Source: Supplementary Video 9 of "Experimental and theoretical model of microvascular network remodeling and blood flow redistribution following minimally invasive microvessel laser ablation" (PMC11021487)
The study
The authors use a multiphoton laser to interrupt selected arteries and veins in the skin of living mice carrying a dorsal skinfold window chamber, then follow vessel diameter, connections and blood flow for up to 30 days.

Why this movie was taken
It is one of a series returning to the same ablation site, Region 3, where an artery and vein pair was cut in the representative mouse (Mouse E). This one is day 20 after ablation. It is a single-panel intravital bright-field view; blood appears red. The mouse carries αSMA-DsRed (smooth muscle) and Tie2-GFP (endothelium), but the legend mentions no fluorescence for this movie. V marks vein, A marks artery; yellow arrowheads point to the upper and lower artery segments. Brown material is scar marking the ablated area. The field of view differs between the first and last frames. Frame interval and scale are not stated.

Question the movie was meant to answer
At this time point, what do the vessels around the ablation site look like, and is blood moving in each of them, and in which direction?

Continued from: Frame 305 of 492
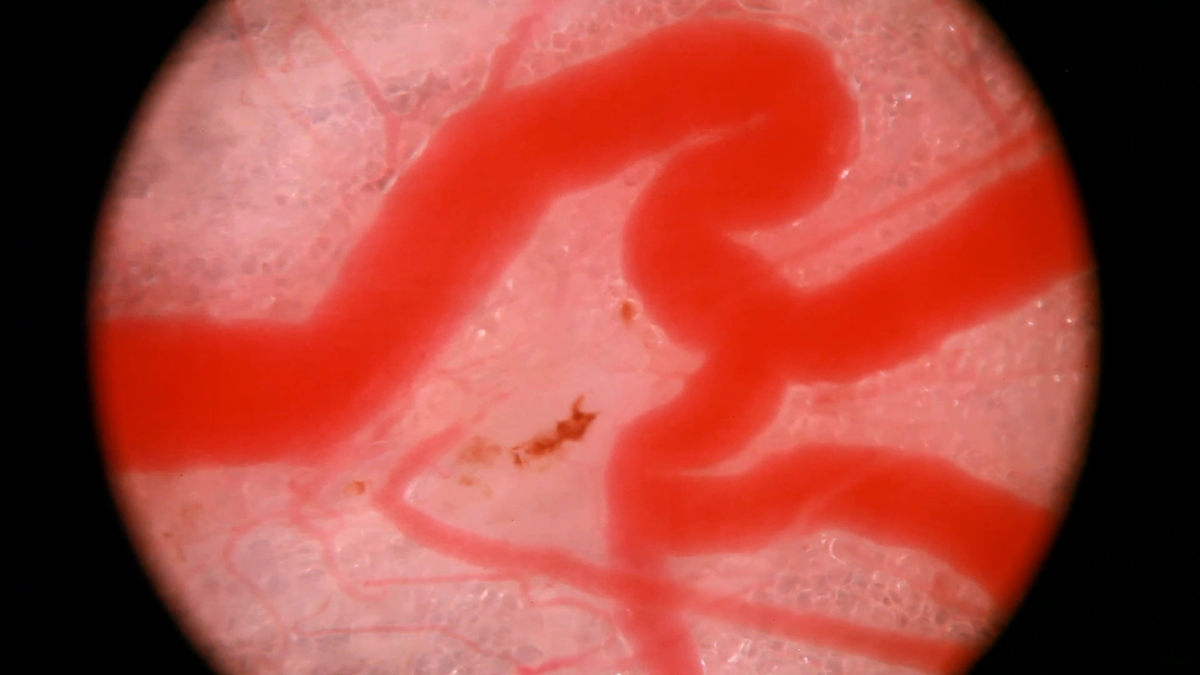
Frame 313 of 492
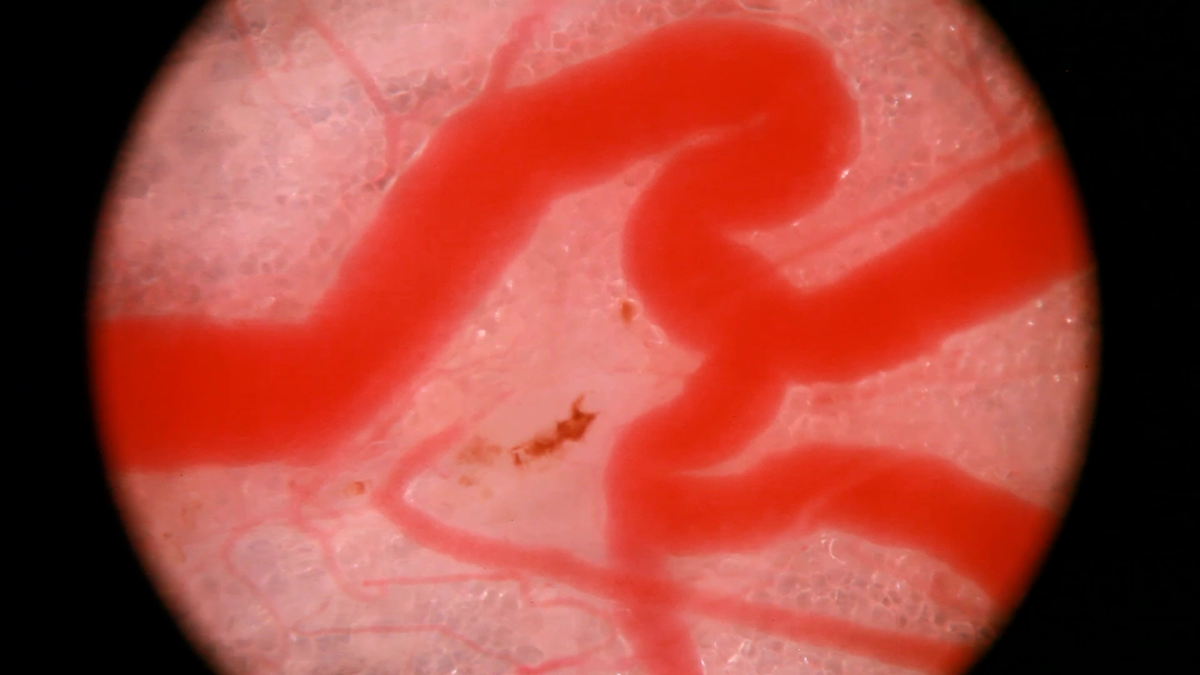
The network did not visibly change over this brief interval, and blood keeps moving through it. The venous detour, both far-side limbs and the two artery segments keep their calibre and filling, with no vasomotion or shift in red cell content.

The near-side vein's red cell column is uniform in the core and fades gradually at the scar-facing margin, where the rounded lumen probably gives light a shorter path through blood. That thinner margin is where motion can be read: between closely spaced moments its texture streams out of the field, away from the detour. A plasma-rich layer at the wall could add to the fading. The lower artery's texture moves toward the hook, and the tributary on the detour's outer edge moves into the vein.

The fine vessel winding from beside this vein toward the lower artery stays evenly filled. Its upper end remains blurred against the vein's margin, so where it joins the vein is still not shown.

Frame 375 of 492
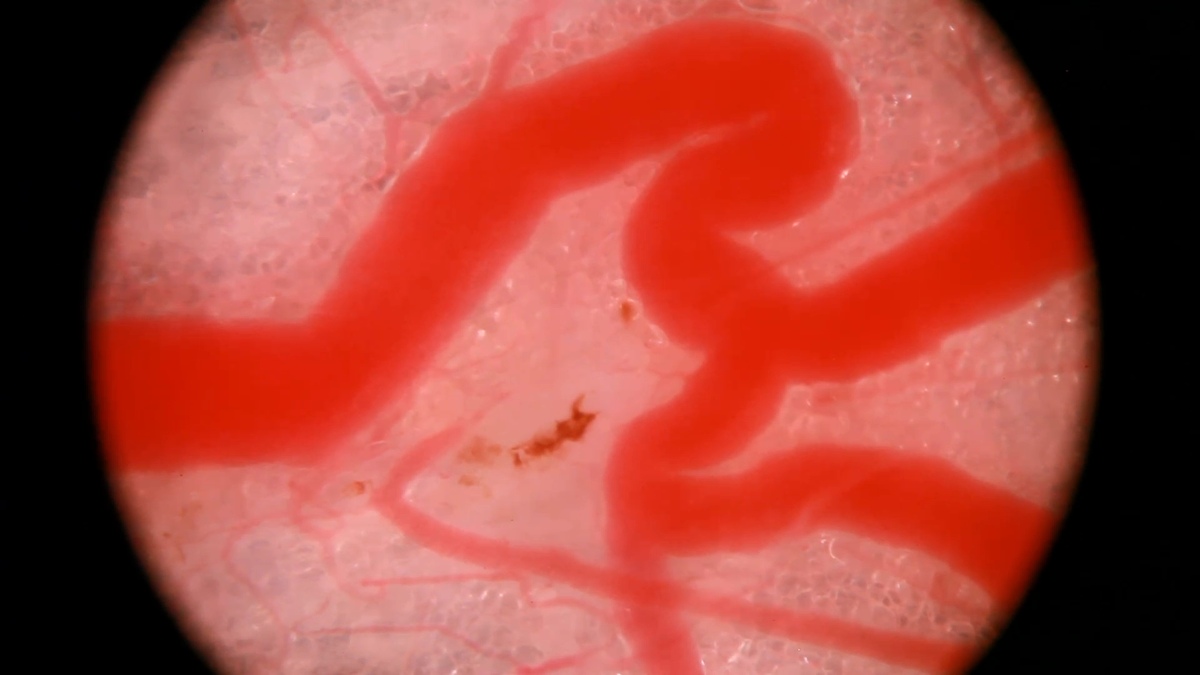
Flow stays steady and the network did not visibly change: the venous detour, both far-side limbs and the two artery segments keep their calibre and filling. Arterial smooth muscle therefore shows no lasting shift in tone, and the near-side vein no shift in blood volume.

Blood runs down both cut arteries toward the wound. In the upper artery red cell texture covers about twice the distance per frame that it does in the lower one. The lower artery's texture can be followed around the hook almost to its tip, so this is a perfused segment with working outlets, not a column of trapped blood. The fine strands beside the hook sharpen slightly, which a small focus shift explains better than new perfusion. They lie between the hook's tapering end and the near-side vein, and could be small vessels or collagen in the healing wound, since not all clearly contain blood. The slender vessel on that vein's margin does carry blood away from the wound, and is the clearest candidate for drainage.

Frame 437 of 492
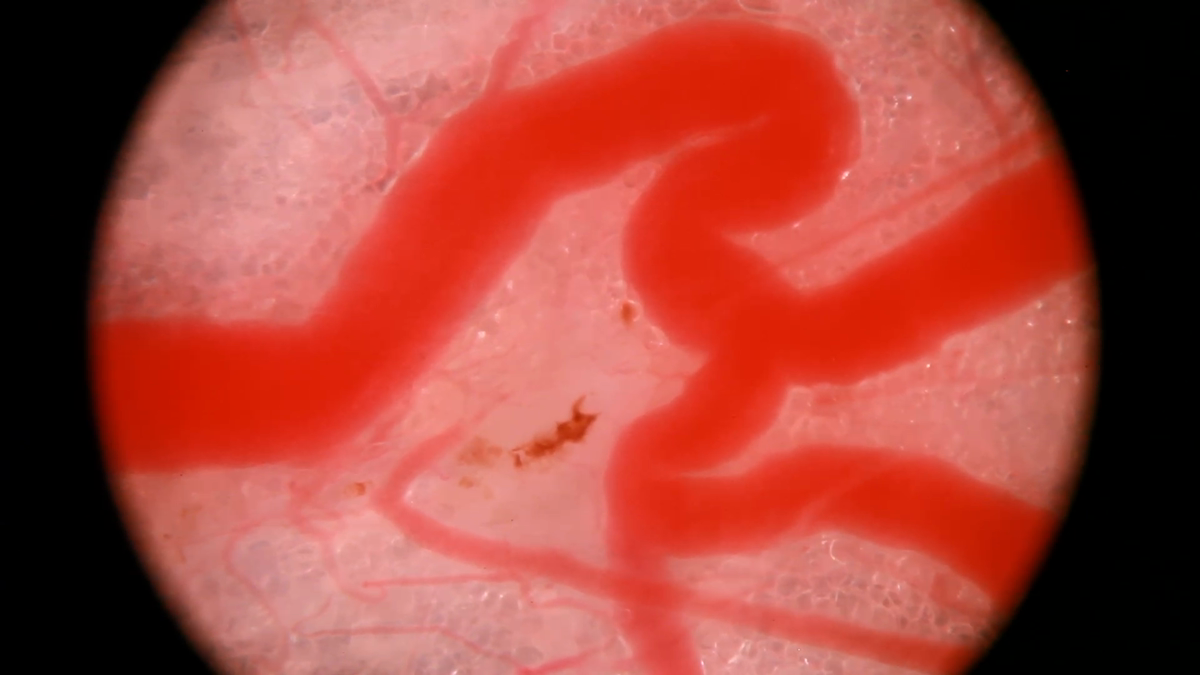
The veins collect blood from the far side and drain it through the detour into the near-side vein. Red cell texture along the walls of both far-side limbs moves toward the bend, texture along the detour and near-side vein moves away from it and out of the field, and the tributary on the outer edge feeds in. Blood in the descending branch also seems to rise toward the bend, though its motion is fainter. This fits the anatomy, since veins normally widen where tributaries merge, and the near-side vein is wider than either limb. The S-bend itself is too dense to follow, so its flow is inferred from what enters and leaves.

Otherwise the network did not visibly change: the detour, limbs and artery segments keep their calibre and filling, and both arteries still carry blood toward the wound. The adipocytes beside the near-side vein vary only slightly in sharpness. Arterial tone and venous volume therefore look steady while flow continues.

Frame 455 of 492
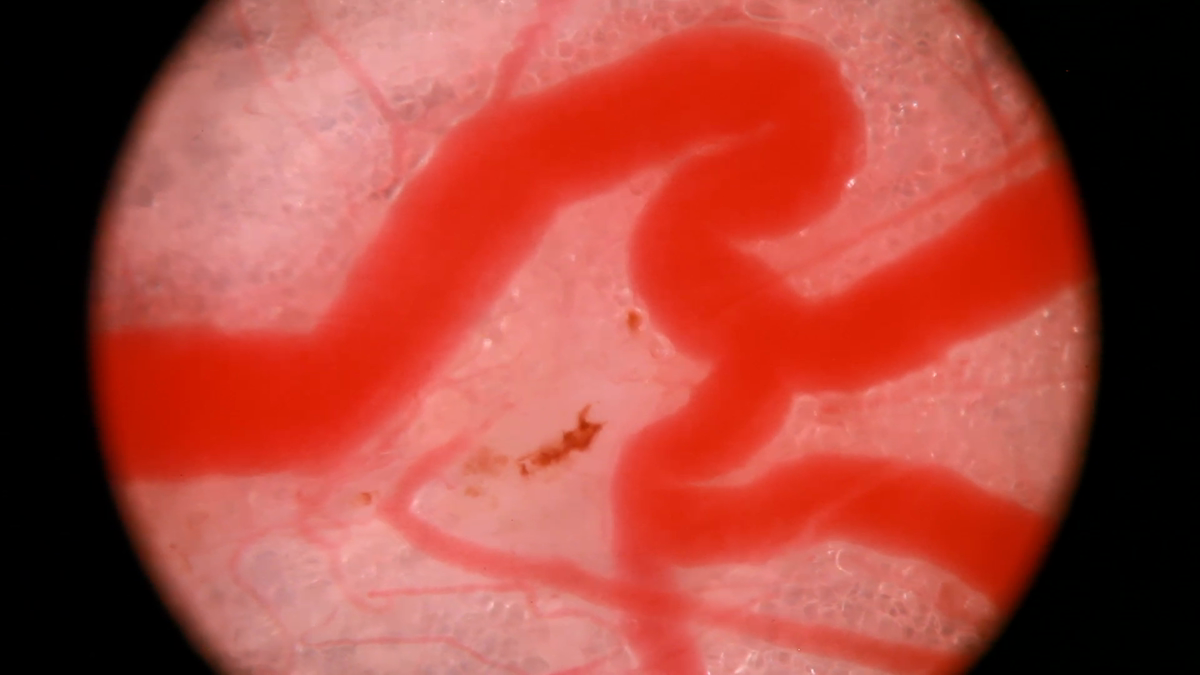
The network keeps its calibre, connections and flow while the tissue starts to slide under the lens. Veins, arteries, scar and adipocytes creep together at first and then faster, by about a third of the lower artery's width in total. That is the whole tissue or the view moving, and not a pulse or a vessel wall distending. A pressure wave would have widened the veins or shifted vessels relative to the adipocytes, and neither happens.

Once this shared shift is allowed for, blood still runs down the lower artery to the hook and down the upper artery to the bend, and the slender vessel at the near-side vein's margin still carries cells away from the wound. The movement has therefore not disturbed perfusion. The strands around the lower artery's hook soften slightly, which focus or motion explains better than lost perfusion. No artery-to-artery bridge appears.

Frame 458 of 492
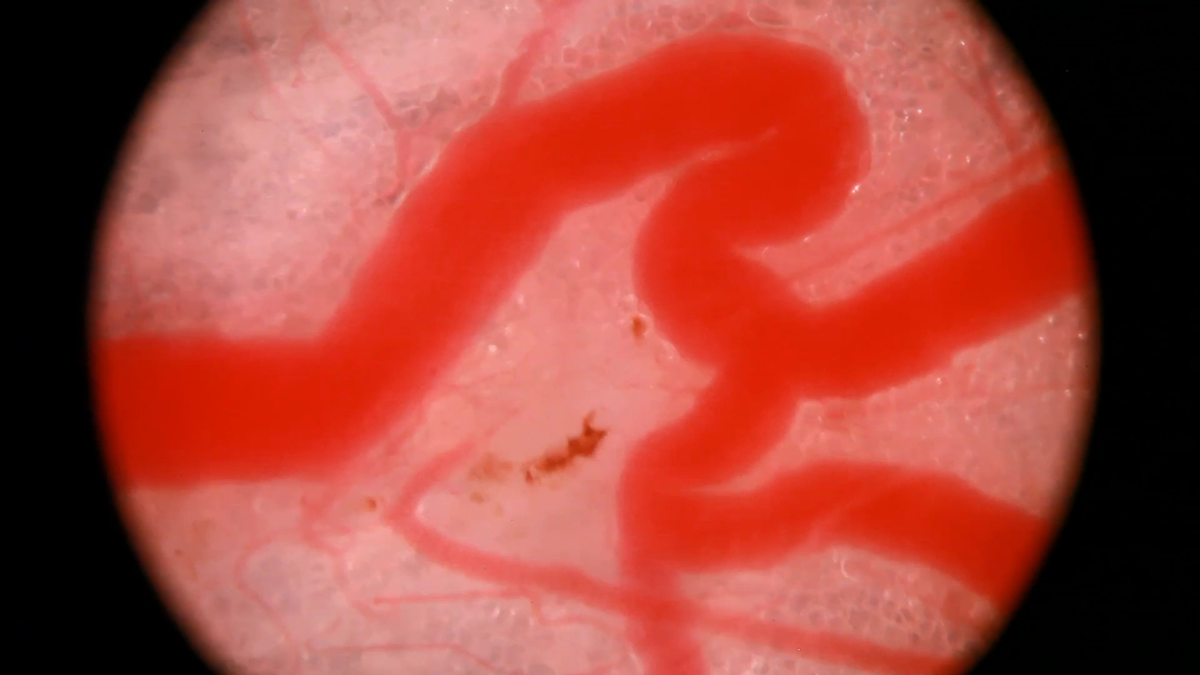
The network did not visibly change; the tissue keeps moving as one piece. The veins, both artery segments, scar and adipocytes shift together by similar amounts from each frame to the next, and every vessel keeps its calibre and its position relative to its neighbours. A pressure pulse would have widened the lumens or pushed the walls against the adipocytes, so this is not a vascular event. The drift continues the earlier creep at a growing pace, without a hold or rebound. A breath or twitch usually comes and goes, so the pattern leans toward an adjustment of the view, though slow movement of the animal is not excluded.

The lower artery's hook and the strands around it soften slightly, as expected for tissue in motion, without any loss of filling. The interval is too short to follow red cells, so it adds nothing about flow, and no artery-to-artery bridge comes into view.

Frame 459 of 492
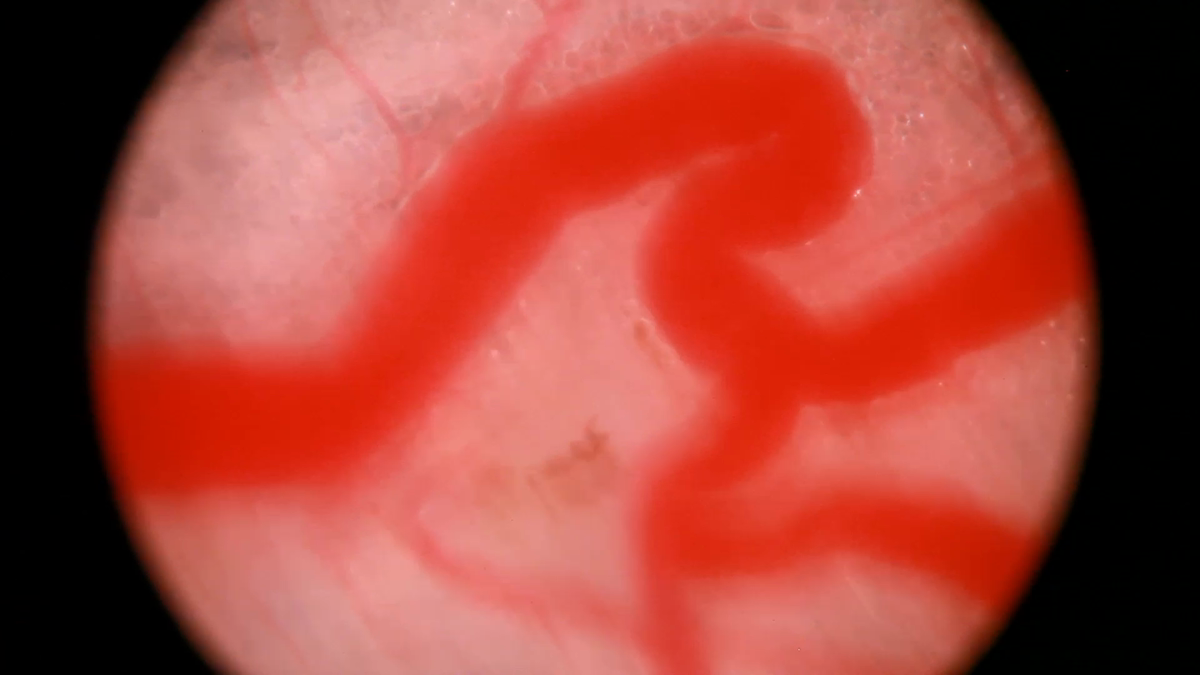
The sliding speeds up abruptly, and the wound side of the network smears with no sign of a change in blood flow. The lower artery's hook, the fine vessels below it and the scar all blur in one frame, while adipocytes around the venous hairpin stay fairly sharp. Scar pigment carries no blood, so its loss of contrast alongside the vessels argues against sudden closure or emptying.

Both the blur and the displacement grow steadily from the hairpin toward the lower artery. A tilt or flexing of the skin could do this, but so could a camera that reads each image line by line while the whole view accelerates, so the gradient cannot be taken as the tissue bending. The apparent thinning of the lower veins lies within their blurred margins and is not evidence of constriction. No red cells can be followed through the smear.

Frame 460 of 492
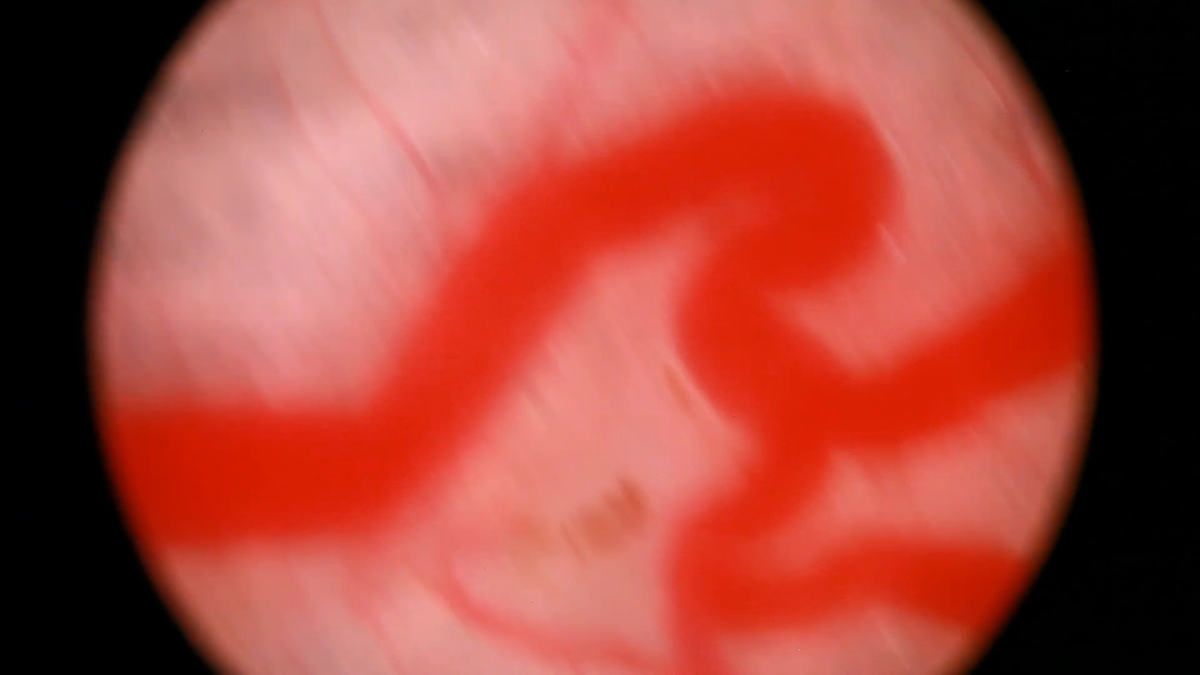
The whole vascular bed is being carried across the field, with no vessel visibly changing its flow. The veins, lower artery, hook and scar all move by broadly similar amounts in one direction, and the streaks left by adipocytes and scar pigment follow that same path. These streaks are motion smear, not red cells travelling or new capillaries.

The smear also explains which small vessels seem lost. The upper artery lies across the motion and fades, while fine vessels beyond the near-side vein run along it and stay traceable. This selective loss fits blur better than closure or emptying. The lower artery's hook is visible again, so its blood column was not lost in the previous frame.

So large and broadly uniform a shift makes repositioning of the view the likeliest cause, rather than a breath or twitch. Vein widths cannot be compared through the smear, and red cell motion cannot be separated from the motion of the tissue.

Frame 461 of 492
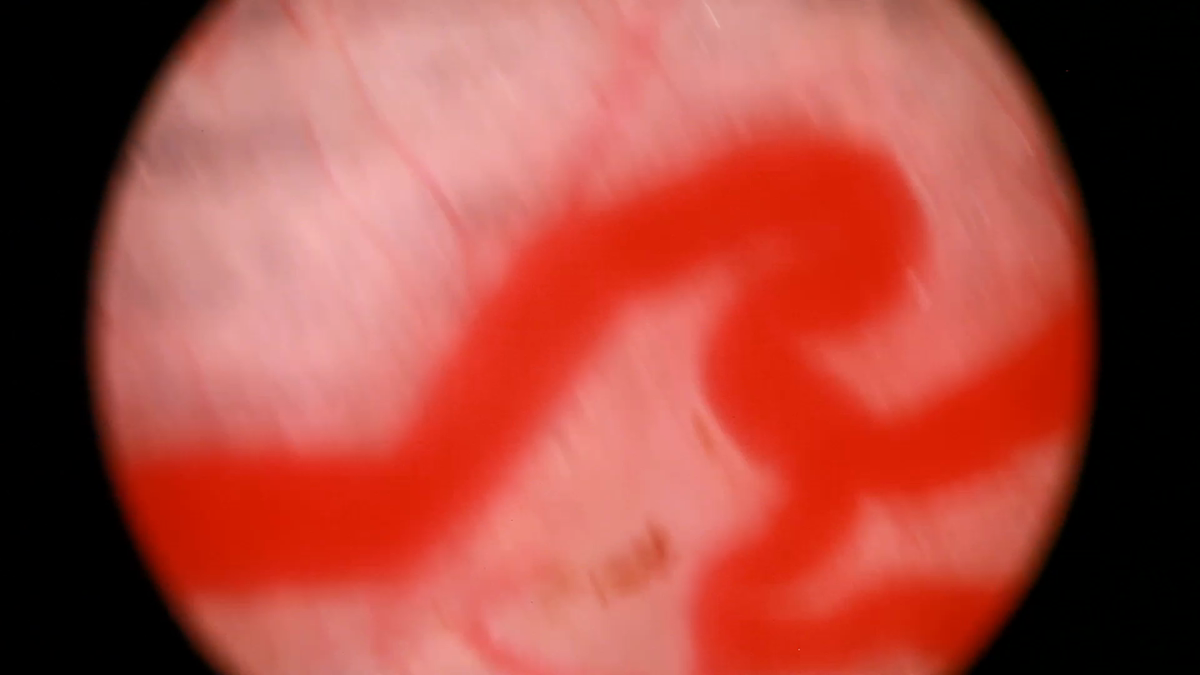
The vascular bed keeps sliding in the same direction with no vessel visibly changing its flow. The venous bend, hairpin, far-side limbs and scar all shift by similar amounts and keep their spacing. A second large step without rebound fits deliberate repositioning of the view better than a breath or twitch. The near-side vein stays about as wide as before despite its blurred margins, so venous volume probably holds steady.

The move brings in more of the tissue on the outer side of the detour, away from the scar. The pale tributary that was seen carrying blood into the vein can be followed farther out, though smear widens and dims it. It is not the labelled upper artery, which lies beside the upper far-side limb and is blurred out here. Fine vessels nearby can also be followed further, but they run along the motion, so smear may lengthen them. The lower artery is leaving the field, not regressing.

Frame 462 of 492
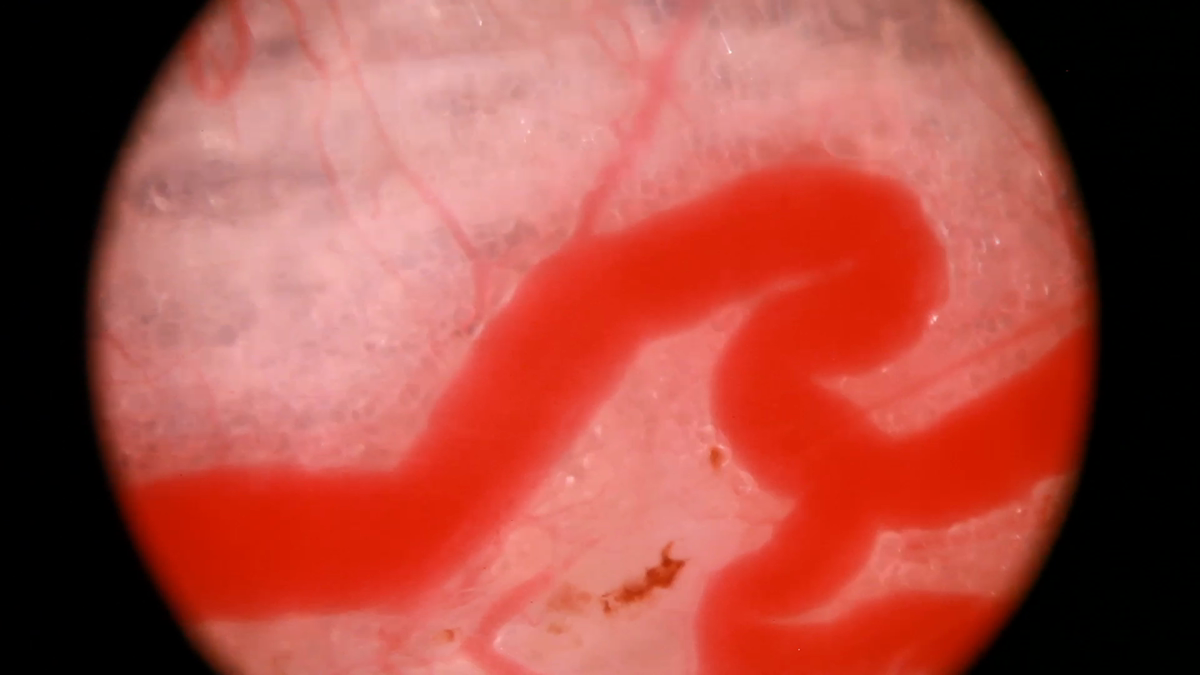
The venous detour is full and unbroken as the slide slows and sharpness returns, so the blur of the last few frames did not reflect emptying or closure. Vein, scar and hairpin move a last step in the same direction and regain their original spacing, so the tissue itself was not deformed. No dilation or constriction appears beyond what the sharper margins explain.

The pale tributary now reads as a blood-filled trunk reaching the outer edge of the detour, with finer vessels near it. Since it carried blood into the vein earlier, these are probably the small venules and capillaries it drains, though a crossing in depth remains possible. Beyond the near-side vein, a slender vessel divides beside the vein wall, perhaps as another tributary, and a coiled vessel lies farther out. The labelled upper artery is visible again beside the upper far-side limb, still ending from view at the venous bend.

The lower artery's hook stays filled at the edge of the field. One frame is too little to follow red cells.

